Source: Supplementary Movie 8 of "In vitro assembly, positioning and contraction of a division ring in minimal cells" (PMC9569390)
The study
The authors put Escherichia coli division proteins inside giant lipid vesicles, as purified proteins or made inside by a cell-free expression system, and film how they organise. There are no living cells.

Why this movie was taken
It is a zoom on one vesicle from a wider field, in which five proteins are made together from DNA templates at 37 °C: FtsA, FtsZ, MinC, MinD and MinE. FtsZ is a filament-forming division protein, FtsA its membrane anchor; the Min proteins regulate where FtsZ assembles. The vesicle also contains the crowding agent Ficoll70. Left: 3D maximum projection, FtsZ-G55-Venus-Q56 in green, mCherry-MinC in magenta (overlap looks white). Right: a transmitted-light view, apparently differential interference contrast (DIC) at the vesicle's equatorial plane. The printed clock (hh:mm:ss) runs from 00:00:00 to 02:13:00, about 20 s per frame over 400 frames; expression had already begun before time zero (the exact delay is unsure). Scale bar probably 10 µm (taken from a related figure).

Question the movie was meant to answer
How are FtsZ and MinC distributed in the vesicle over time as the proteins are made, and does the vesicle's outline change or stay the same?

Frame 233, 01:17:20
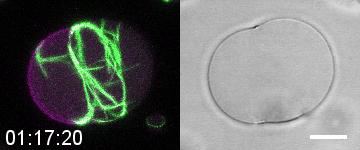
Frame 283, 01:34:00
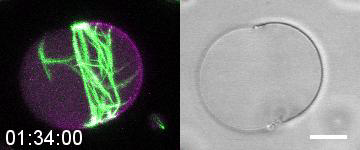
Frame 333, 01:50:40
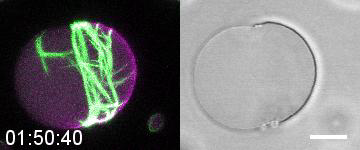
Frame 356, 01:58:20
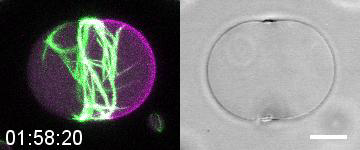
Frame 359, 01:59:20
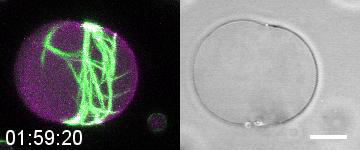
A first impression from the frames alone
Membrane lobes swell about a quarter-cycle after MinC arrives, so Min chemistry and shape look mechanically coupled. Seen: MinC coats a small lobe, that lobe enlarges over the following views, and MinC then moves to the other lobe. At 02:01:20 the left cap is already present while the outline is still shifted right. At 02:01:40 the left lobe has swollen. The order repeats over many cycles of about 65-75 s. Known: Min waves can deform giant vesicles reversibly. Inference: Min binding changes membrane tension or curvature and drives lumen or membrane past the FtsZ band. The lag could also carry feedback, with a large lobe helping to end MinC occupancy. Caveat: one view every 20 s leaves a faster, reversed-order cycle possible.

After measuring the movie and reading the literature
Vesicle slides past its protein ring after Min
In one artificial cell, the whole rounded vesicle shifts about 3 micrometres back and forth past a nearly stationary FtsZ ring, apparently following the MinC cap by about a sixth to a fifth of each Min cycle, which makes each side look as if it swells in turn.

The movie shows one constricted vesicle with an FtsZ band at its waist and MinC alternating between the poles. Its 20 s sampling cannot alone settle which signal leads, and the cause cannot be tested here. The reader saw each lobe swell after MinC arrived. The timing holds; the geometry is different.

Across frames 171-400, MinC asymmetry and the sideways position of the outline share one rhythm, slowing from about 60 to 74 s, with the outline trailing by 50-71 degrees in all five windows. Cycle by cycle, MinC comes first in 54 of 54, if the period is not aliased. Transmitted-light edges alone agree (73 degrees). The lag is 10-15 s, shorter than one frame.

The lobes hardly inflate. Fitted circles keep their radii to 2-5% while both centres move the same way by 10-15 px. The FtsZ notches move at most 0.5 px. The outline travels 11.9 px each way, about 3 um; the FtsZ centroid moves 1.1 px and a neighbour 0.25 px. The body slides past a nearly stationary band, so estimated volume on each side changes by 22-26% with the total conserved. Some tilt is also present, but rigid rolling or tilt cannot give fixed notches with co-moving lobes.

In Movie 2, purified proteins form a ring in a vesicle whose outline stays almost still. The ring moves away from the MinC pole by about 8% of the diameter, lagging by about 114 degrees at 6.4 frames per cycle. The simplest reading is that Min drives FtsZ from the occupied pole in both; in Movie 8 the band is held, so the vesicle moves. The different lag counts against a single simple mechanism, and what holds the band is unknown. No feedback of shape on Min is required or tested.

In Movie 7, 0 of 12 other vesicles move comparably, but none has a comparable Min dipole. One is a large ringed vesicle with static MinC, and it stays still, consistent with motion needing Min cycling but only one vesicle.

The authors report the synchronous motion in the legend and offer Min-induced membrane mechanics to a reviewer; Fig. 4 and Supplementary Figs 7 and 8 contain no lag. Godino and colleagues already plotted a phase-shifted Min-driven shape oscillation. What remains new is the measured lag and that the body, not the ring, moves.

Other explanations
1. Reader's version: Min binding changes tension or curvature so each lobe swells, perhaps feeding back on Min (about 18%). For: ring-plane volumes exchange by 22-26%; the authors suggest Min-induced curvature; MinDE can deform liposomes. Against: lobe radii hardly change. Feedback is untested.
2. Rocking or rolling of the dumbbell on the glass as main cause (about 15%; probably a contributor). For: oscillating right-edge DIC contrast and length, ring looking like a tilted ellipse in frames 214-228, shifting back-side arcs. Against: rigid rolling would carry the notches along, yet they stay within 0.5 px; tilt about the notch axis would move the lobe centres oppositely, yet they move together.
3. Aliasing: true period about 27-30 s with motion leading MinC (about 5%). For: 20 s sampling allows it, and regression on previous or next MinC sample fits equally well (81% each). Against: no frame has both caps above half-maximum, although stack duration is unknown; Movie 2 gives about 104 s and the same order.
4. Stage drift, segmentation or display artefact (below 2%): static neighbour; DIC and fluorescence edges agree, r = 0.93 and 0.98.

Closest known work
PMC9569390 (source, opened): reports the synchronous motion and proposes Min-induced membrane mechanics; in the parts read, lacks lag and geometry.
NEAREST OUTSIDE: PMC6823393 (Godino 2019, opened): cell-free MinDE in liposomes; elongation plotted as 'phase shifted' relative to lumenal MinC (Fig. 5b caption). Same: phase offset between Min and shape. Differs: no FtsZ ring inside; whole-liposome elongation. It also reports that MinD alone did not change shape.
PMC7986748 (opened): MinDE reversibly deforms flat vesicles, area fluctuating in synchrony with MinD. Differs: flat vesicles on a supported bilayer, no ring.
PMC11607352 (opened): MinDE positions actomyosin bundles at mid-vesicle by diffusiophoresis, with positional fluctuations and two-lobe constriction. Differs: the bundles move in the vesicle; no lag in the passages read.
PMC7659017 (abstract only): theory of mechanochemical feedback. PMC9262947 (abstract only): Min waves pattern FtsA-anchored FtsZ without MinC.
LEFT AS NEW, in one vesicle: the measured lag, and that the body slides past a stationary band with nearly constant lobe radii.

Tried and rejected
Stage drift: neighbour static. Independent lobe inflation: radii nearly constant. Pure rolling or tilt: fixed notches with co-moving lobe centres. Regression on previous or next MinC sample: 81% each, uninformative about direction. Movie 2 whole-outline centre: bimodal, threshold-dependent, replaced by phase-averaged edges with one outlying bin. Early pole-to-pole stage of the second large Movie 7 vesicle: too dim. Early frames of Movie 8 give unreliable segmentation and were not used for phase. Whole lobe transverse height was contaminated by the ring and replaced by circle fits.

